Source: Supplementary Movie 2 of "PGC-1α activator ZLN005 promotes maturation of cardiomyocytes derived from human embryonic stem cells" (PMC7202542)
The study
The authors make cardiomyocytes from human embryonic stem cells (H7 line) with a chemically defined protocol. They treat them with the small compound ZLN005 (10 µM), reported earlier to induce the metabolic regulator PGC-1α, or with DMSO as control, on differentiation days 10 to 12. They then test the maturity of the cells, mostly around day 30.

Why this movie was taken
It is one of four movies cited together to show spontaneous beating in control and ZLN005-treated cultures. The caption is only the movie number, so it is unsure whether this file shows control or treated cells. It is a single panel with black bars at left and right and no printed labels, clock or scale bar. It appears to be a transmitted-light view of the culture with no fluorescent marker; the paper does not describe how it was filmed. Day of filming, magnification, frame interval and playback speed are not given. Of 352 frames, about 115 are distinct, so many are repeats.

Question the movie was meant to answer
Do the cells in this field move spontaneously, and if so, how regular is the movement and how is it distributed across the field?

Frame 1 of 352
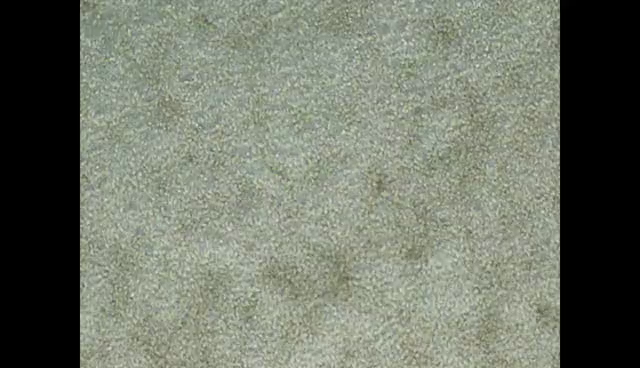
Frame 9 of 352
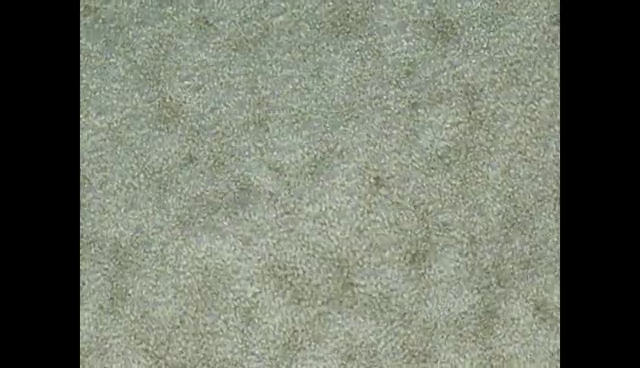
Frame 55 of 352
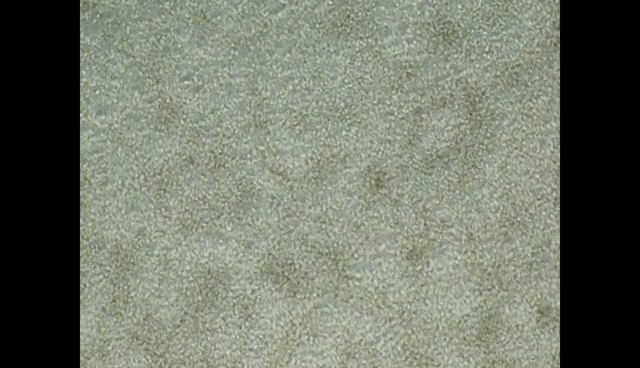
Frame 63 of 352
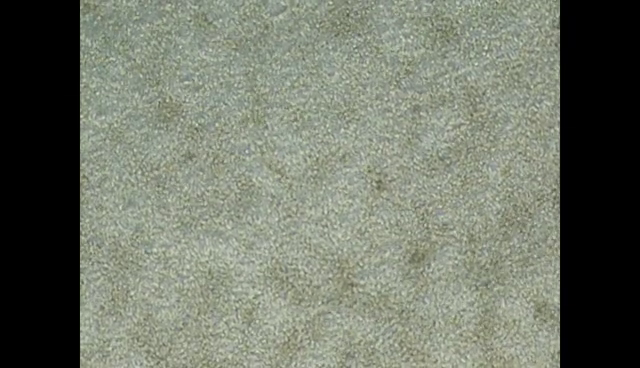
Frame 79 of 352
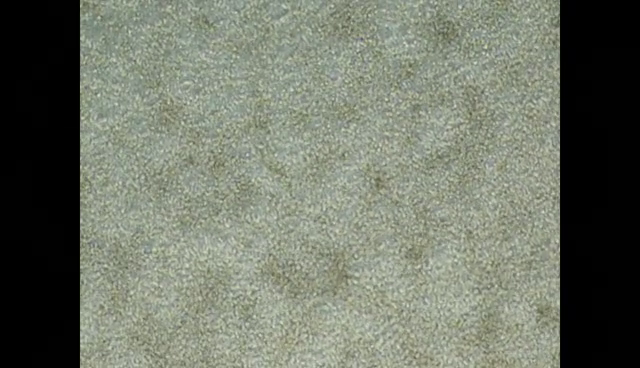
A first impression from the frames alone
Several contraction waves in the sheet at once: crossing time exceeds the beat interval. Seen: each band of darkened, drawn-together tissue takes close to 30 frames to cross, but bands pass the centre about every 19 frames on average (10 to 27). Two are often in view and the field never rests as a whole. Known: pacemaker-driven, well-coupled cardiomyocyte sheets usually activate a small field almost together, then pause. Inference: the spatial wavelength is about the size of this field or smaller. That is the condition in which re-entry can fit in a culture well, so a rotating wave beyond the upper left is a serious candidate. A fast focal source with slow conduction, or a very large field, would look the same.

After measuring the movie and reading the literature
Beating sheet carries several contraction waves at once
In one film of lab-grown human heart cells the sheet does not beat together and then pause; contraction waves keep sweeping from upper left to lower right, with at least one contracting band almost always in view, whereas the one comparable film beats more nearly together and then rests.

Untested first: the film has no label, scale or true clock, and nothing outside the field is seen, so the source of the waves cannot be settled.

A well-coupled sheet of heart cells usually contracts almost together in a small field and then rests. Movie 1 comes close: it beats every 35 frames, with a lag of about nine frames across the field, and rests in between. Movie 2, one of two comparable films, does not rest. Bands of contraction enter at the upper left and travel to the lower right; this direction holds 94% of the relevant power, against 41-51% in 10 shuffles. Fifteen beats were counted at each end of the diagonal. Fronts move 13-14 px per frame and lie about 300 px apart in a field of 480 by 368 px. At least one band was on the diagonal in all 351 frames examined. The first reader's observation stands, with crossing nearer 37 frames than 30 and a mean interval of 21.6.

Frame repeats are an export artefact: each distinct image advances the wave about 40 px however long it is held. Intervals stay uneven on the corrected clock (CV 0.22-0.32 at five of five probes), though each beat has only six or seven samples.

The heading shifts from about 56 to 35 degrees, and once, near frames 131-158, fronts of different tilt meet and merge. Fronts are slightly concave in three of five separate windows, but weakly so or flat in others, and convex in frames 130-165. This disfavours one close focus in uniform tissue. It fits re-entry outside the field, several foci, or waves bent by an obstacle; no rotation centre is seen, so re-entry is a candidate at about 40%, no more.

The paper's electrode maps span 15-17 ms, about 2% of a beat; here crossing exceeds a beat. But motion lag in Movie 1 is already about a quarter of a beat, so motion delays overstate electrical ones or conduction was slow there too. Slow conduction in Movie 2 is the likeliest reading, not a measurement.

The authors cite the movies for more homogeneous beating after ZLN005 and do not describe waves. Order and rate suggest Movie 2 is treated; the homogeneity claim suggests the reverse. Dye-free spiral contraction waves in human stem-cell sheets are known (PMC5715012), so this is a new case of a known kind, from one field. Whole-well voltage or calcium imaging, with scale and label, would decide.

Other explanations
1. Repeated frames, drift or compression making the waves: about 2%. Shuffling abolishes direction; whole-field shift sd 0.16-0.23 px v local 1.2-1.3 px.
2. Temporal aliasing: about 3%. A 40 px step in 300 px is 0.13 cycle; reversal would need nearly one beat per source frame (inference).
3. Very large field with normal conduction: about 6%. The electrode maps span 15-17 ms at about 1.1-1.6 Hz, some 2% of a beat, against 170% here. With a 200 um pitch (usual, not stated) that is about 10 cm/s. Image grain is about 6.5 px; if a grain is a cell the wavelength is about 1 mm, but cells cannot be resolved with certainty.
4. Motion lag overstating electrical delay: about 9% as the whole explanation. This has support: in Movie 1 the motion lag is already about 26% of a beat, also far above the electrode maps, so motion and electrode delays should not be equated; contraction order need not follow excitation (PMC7511828). Against: fixed delays do not readily give a re-orienting, merging train longer than a beat.
5. One regular focus in uniform tissue close by: disfavoured by uneven intervals, heading shift and lack of strong convexity. A distant or irregular focus is not excluded; it is inside the 20% above.

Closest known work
Nearest opened: PMC5715012: dye-free motion films of human iPSC cardiac sheets with one-way waves and, after an IKr blocker, anchored and meandering spirals; conduction 42-53 mm/s. Same: contraction waves mapped without dye. Left as new here: an untested-drive wave train with wavelength below the field in a spontaneously beating hESC sheet, where no channel blocker is reported and no core is seen.
PMC4452796 (opened): spontaneous re-entry in rat monolayers on glass, in calcium maps and as high-frequency phase-contrast video; period very stable at 255 ms, unlike here.
PMC6004038 (opened): microscopic re-entry from slow conduction (about 41 mm/s) in HL1-6 cells; different cell, fluorescent mapping.
PMC5339708 (opened): hESC cardiomyocyte monolayers, 35-120 mm/s; benchmark.
PMC7511828 (opened): contraction order differs from excitation order; rival.
Abstract only: PMC5509676 (induced rotors in hESC atrial sheets), PMC7070090 (spontaneous circulating waves in rings). One search on ZLN005 found no such report.

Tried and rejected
- Rotation centre in the field: none anchored; singularities present in 21% of frames and moving. The same method yields many spurious ones while Movie 1 rests, so singularities alone are weak; the visible merging is firmer, but is one event.
- Unequal beat counts as proof of block: intensity gives lower left 16 v upper right 13, divergence 18 v 16, but threshold-dependent peaks make this suggestive only.
- Locating a focus by curvature: no consistent convex fronts, and one window (130-165) is convex.
- Field-wide speed wobble of 10-16 px/frame: export jitter, since shift per distinct frame is nearly constant.
- Absolute conduction speed: not recoverable.
- Not run: wave-by-wave tracking, a model of fixed contraction delays, and a repeat of the band count at other thresholds.

